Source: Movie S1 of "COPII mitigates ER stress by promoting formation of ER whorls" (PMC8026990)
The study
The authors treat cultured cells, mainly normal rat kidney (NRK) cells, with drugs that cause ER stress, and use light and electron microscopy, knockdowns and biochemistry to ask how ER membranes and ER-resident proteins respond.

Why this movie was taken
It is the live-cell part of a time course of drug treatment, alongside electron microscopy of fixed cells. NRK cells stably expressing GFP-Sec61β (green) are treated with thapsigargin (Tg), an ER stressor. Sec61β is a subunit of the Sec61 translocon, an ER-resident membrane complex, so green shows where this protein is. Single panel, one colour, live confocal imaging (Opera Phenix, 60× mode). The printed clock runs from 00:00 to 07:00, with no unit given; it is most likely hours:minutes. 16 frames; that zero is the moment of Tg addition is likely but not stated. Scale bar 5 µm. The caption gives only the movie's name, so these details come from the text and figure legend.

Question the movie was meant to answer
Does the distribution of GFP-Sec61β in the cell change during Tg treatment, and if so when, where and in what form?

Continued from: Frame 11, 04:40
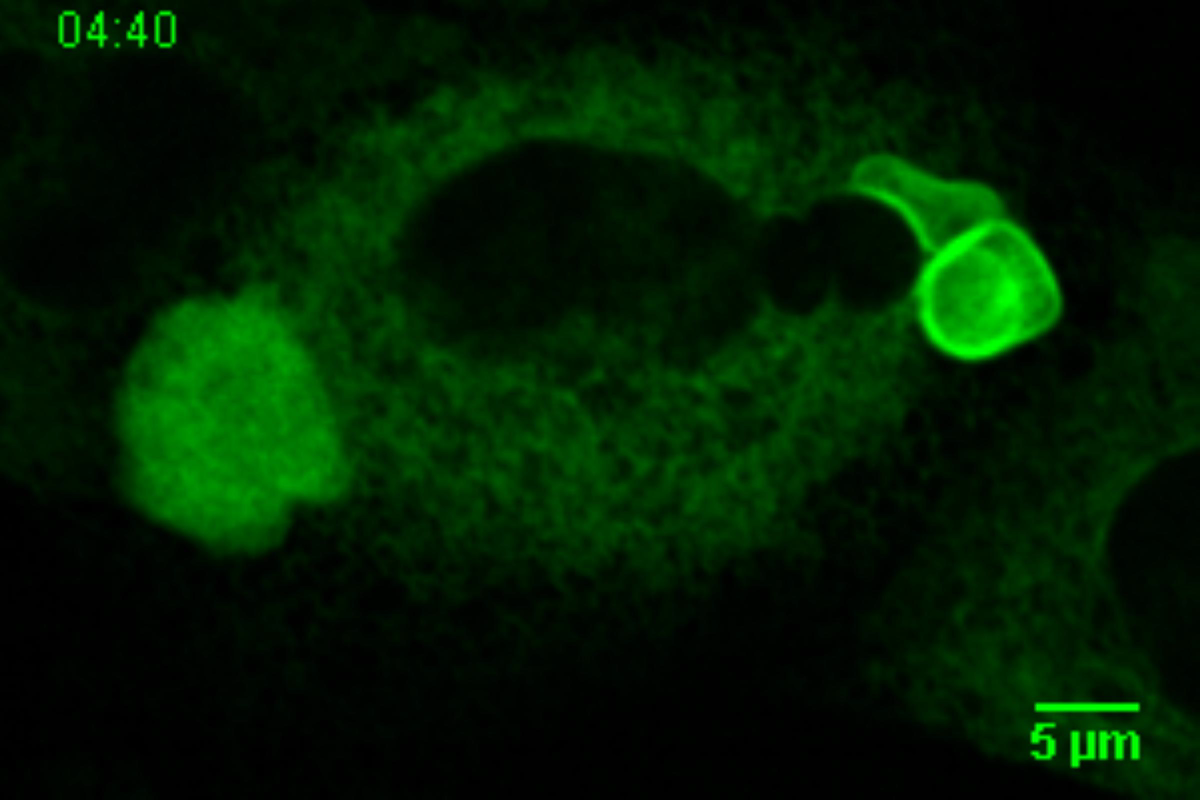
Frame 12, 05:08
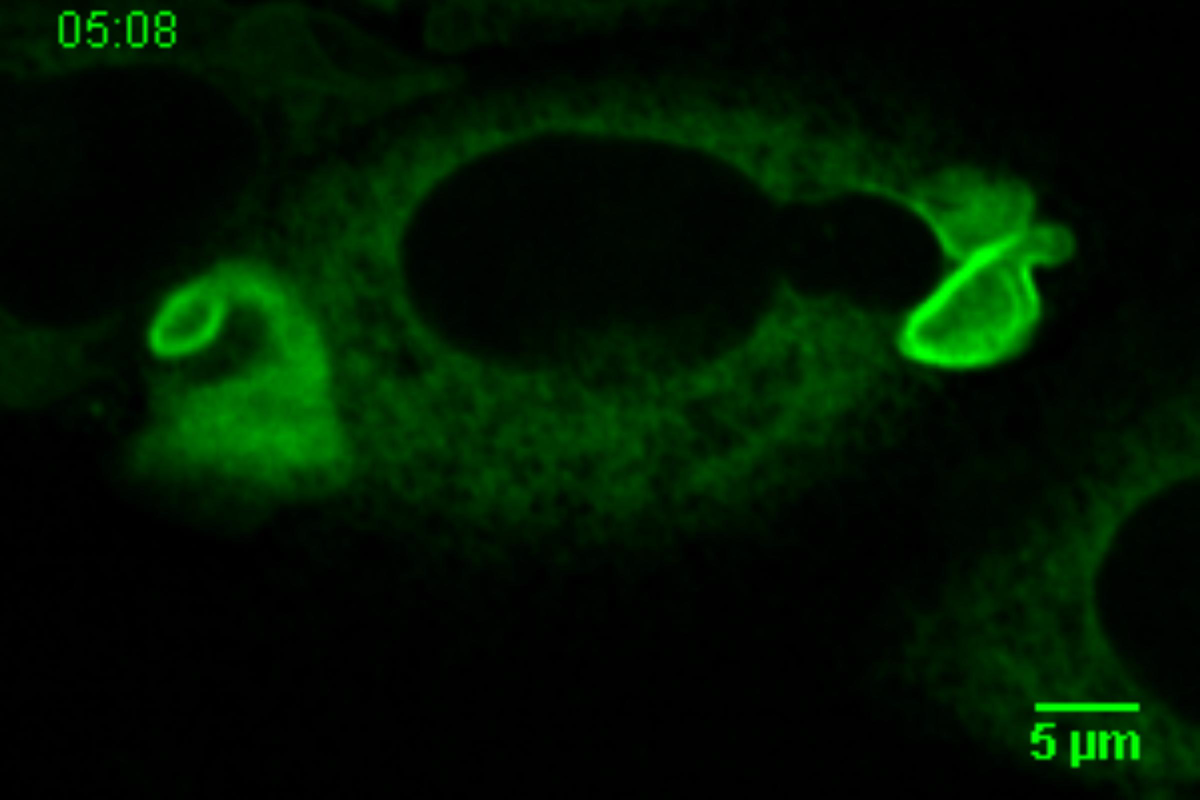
Translocon-bearing ER at the far pole has now begun forming a rimmed body too, more than two hours after the first shell appeared beside the neighbour. The uniform mass has given way to a curved arm of dense ER that ends in a closed Sec61β loop about 4 µm long, with a dark gap under the arch. The loop joins the arm, and the arm joins the remaining diffuse mass, so gathered membrane is probably being drawn out and curled into the loop. This favours packing first and wrapping later at both poles, over my alternative that they gather ER differently. The sharper nuclear edge shows a shifted optical section, which may exaggerate the hollowing.

Beside the neighbour, the larger body has flattened into a wedge with a doubled rim on one flank, as layered cisternae would give. A 2 µm knob projects next to it, and the smaller body has become diffuse.

The dark compartment now opens broadly into the nucleus, strongly supporting a nuclear bulge.

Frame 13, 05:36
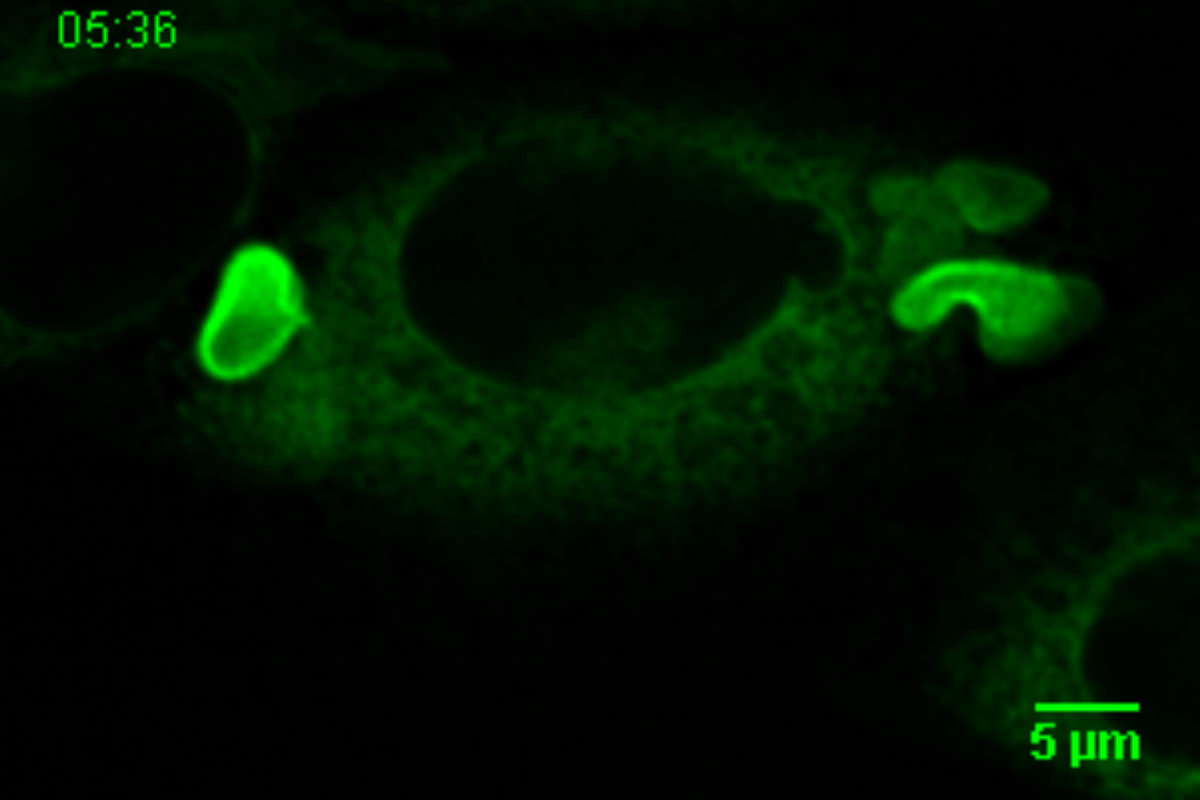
Translocon-bearing ER at the far pole has now been packed into one compact, rimmed body. The loop, arm and most of the diffuse mass have given way to a body about 7 µm long, with an intensely bright cap and a closed Sec61β rim around a dimmer core. Only a faint patch of the mass remains beside it, so gathered membrane was probably drawn in and layered, as packing first and wrapping later predicts. A small spur points toward the network and may be a remaining connection, but continuity is unresolved.

At the opposite pole, the wedge has become a bent body about 9 µm long, brightest along its convex edge, as though stacked cisternae had folded. Dimmer lobes beside it may derive from the smaller body and knob. Both poles keep remodelling while the central mesh persists, perhaps slightly dimmer.

The nuclear bulge looks much smaller, but ER texture again overlies the nucleus, so the changed optical section prevents me calling this retraction.

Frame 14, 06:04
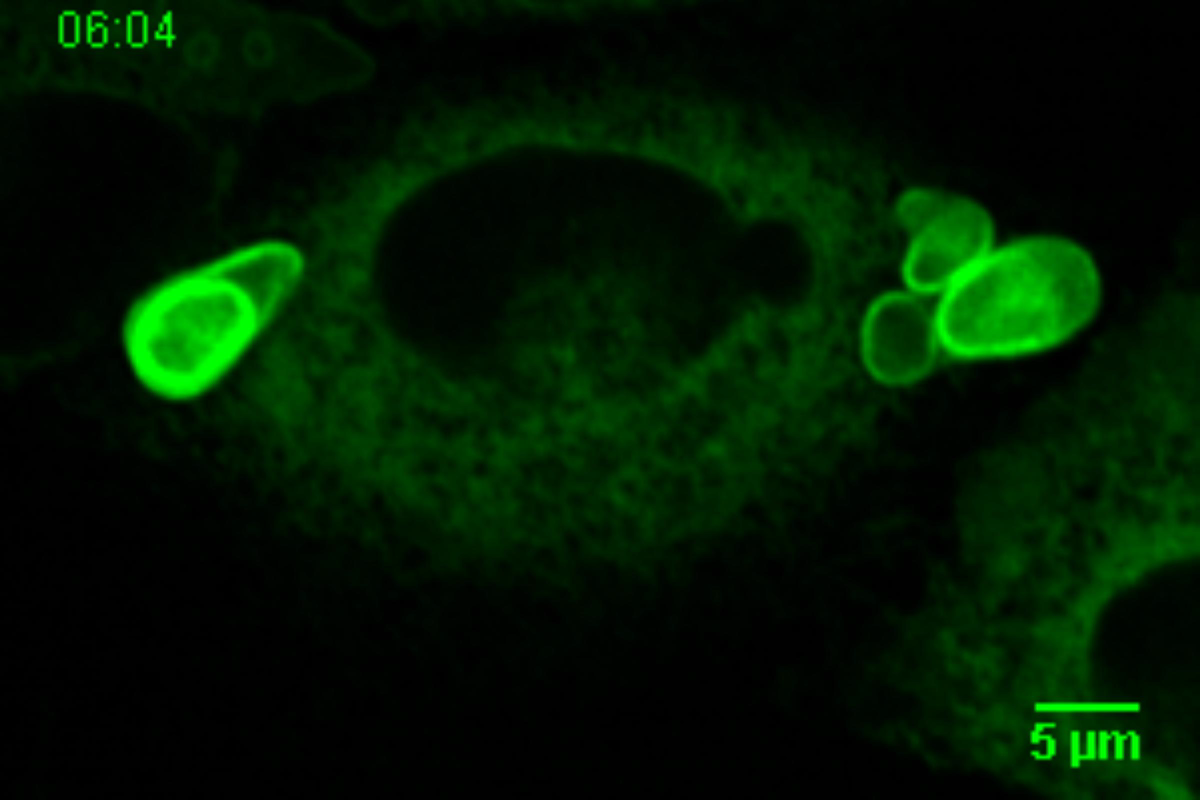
Translocon-bearing ER at the far pole now shows its clearest nested form. A closed, thick Sec61β ring about 6 µm long sits within a teardrop body about 10 µm long, whose thinner outer wall tapers toward the nucleus. The earlier cap and rim have probably curled into this ring, with several cisternae stacked in its thick wall, as in a whorl, although the wall is bright enough to saturate, which makes it look thicker. Two bodies pressed together could share such a wall, but a simple ER-packed bleb would not readily produce it. The taper may derive from the earlier spur, though no bridge to the network is visible.

Beside the neighbour, the bent body and its lobes have given way to three touching, rimmed bodies. The largest, about 8 µm, is filled with Sec61β; a 4 µm sphere has a thin rim and a dimmer interior that is still a little brighter than the mesh, so it probably encloses some membrane in few layers, though blur from its rim means a swollen cisterna cannot be excluded.

Two faint 1.5 µm rings in another cell hint that this is not unique. The central mesh persists, and the round nuclear bulge is clear again, so it had not retracted.

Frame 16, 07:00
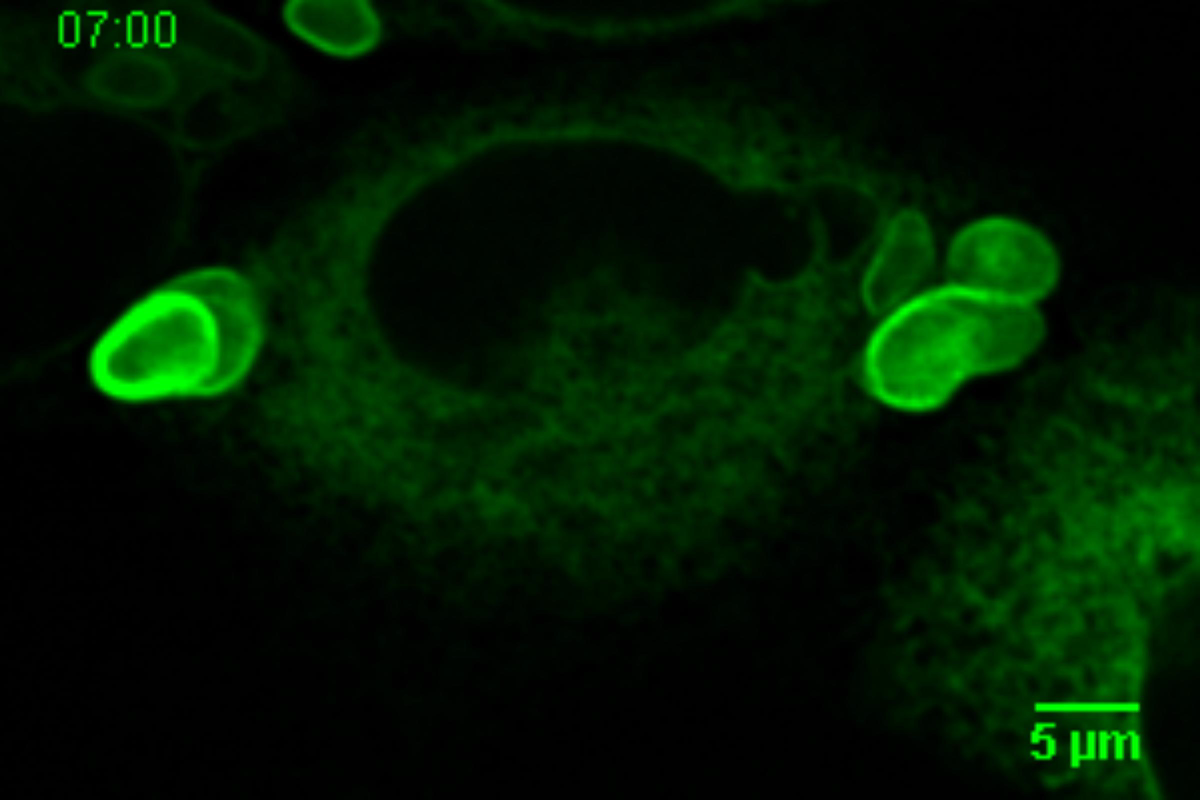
By the end of the movie, translocon-bearing ER is divided between a persistent network and nested bodies at both poles, which hold roughly two-fifths of the cell's Sec61β signal in this section. At 06:32 the far pole showed several curved walls stacked outside its thick ring; by 07:00 they form a blunt cap, while the ring has stayed about 6 µm long, so a stable layered core probably sits inside pliable membrane. Beside the neighbour, a bright loop 2-3 µm across on the largest body at 06:32 has gone again. Three rimmed bodies remain, the largest now bean-shaped, but they rearranged too much to trace individually.

A rimmed body at least 4.5 µm long has come into view in another cell, and the cell that held small rings at 06:04 now shows rings up to about 4 µm long, strengthening the case that the response is shared. The neighbour still shows mesh, apart from one faint ring about 2 µm wide at its margin. The nuclear bulge had two lobes at 06:32, meeting at a narrow neck crossed by only a faint Sec61β line; at 07:00 a clear septum divides them. The outer lobe is therefore more likely nucleus pinching off than ER lumen, though a changed section could also expose the septum.

Gathering thus began near two hours and wrapping followed, without visible reversal. Sequestering translocons could reduce protein entry into stressed ER, but that is a guess; layering needs electron microscopy.

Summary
The ER is a continuous membrane where Sec61 translocons admit new proteins for calcium-dependent folding. Thapsigargin is known to block SERCA, draining ER calcium and activating the unfolded protein response. In this NRK cell, Sec61β marked an ordinary nuclear envelope and mesh at 00:00 and still did at 00:56. By 01:52 translocon-bearing ER had begun gathering at both cell ends, and by 02:20 it formed dense, bounded masses. Beside the neighbour, a bright shell appeared at 02:48 and closed, rimmed bodies by 03:44. The far pole lagged: its mass stayed rimless until a loop formed at 05:08, then became a compact body at 05:36 and a thick-walled ring inside a larger body at 06:04, with several nested outer walls at 06:32. Both poles kept remodelling, and at 07:00 rimmed bodies held roughly two-fifths of the section's Sec61β signal alongside a persistent mesh. Packing first and wrapping later probably reflects cisternae stacking and curling, as in the ER whorls seen with Sec61β in thapsigargin-treated HEK293T cells (PMC8865080), but ER-filled blebs of the cell edge remain possible.

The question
Yes: Sec61β moves from an even network into local masses, then into bright, rimmed and sometimes nested bodies at the cell poles. Gathering is visible from 01:52 and clear at 02:20; shells appear from 02:48 at one pole and 05:08 at the other, and bodies persist to 07:00. The movie answers when, where and in what form clearly for this cell, best at 00:00, 02:20, 03:44, 05:08 and 07:00. It answers only partly overall: one cell is followed closely, the optical section shifts between frames, and drug addition at zero is assumed. There is no untreated control, which matters because about 11% of vehicle-treated HEK293T cells carrying this marker also showed whorls, against about half with thapsigargin (PMC8865080), and GFP tags can weakly dimerise on membranes (PMC6471090). Layering, continuity with the network and whether the bodies lie inside the plasma membrane are unresolved.

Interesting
First, the two poles form their first Sec61β shell or loop 2 h 20 min apart, and the neighbour is still almost all mesh at 07:00 while two other cells hold rimmed bodies. Local conditions, such as membrane supply, cytoskeleton or available curving factors, may set when wrapping starts. The delay is clear, its cause a guess. Imaging many cells in z-stacks with microtubule and plasma-membrane markers, with and without nocodazole, would test this and the bleb alternative.

Second, the nucleus has a nub at 00:56 that is a lobe by 01:52, large at 05:08, two-lobed at 06:32 and divided by a septum at 07:00. Nuclear deformation is likely, but in mast-lineage cells and macrophages thapsigargin balloons the space between the two nuclear membranes (PMC12238333), which could look similar. A link to the drug or to the adjacent ER bodies is uncertain. DNA and lamin markers in treated and untreated cells would test it.

Third, the mesh persists while the bodies grow bright, so sequestration is partial. The bodies might hold translocons apart from translation, which is speculative. In HEK293T cells whorls usually contained ATL3 but seldom a lumenal marker or Rtn4a (PMC8865080), so ER proteins may be sorted. FRAP could test exchange with the network, and ribosome and lumenal markers could test sorting here.

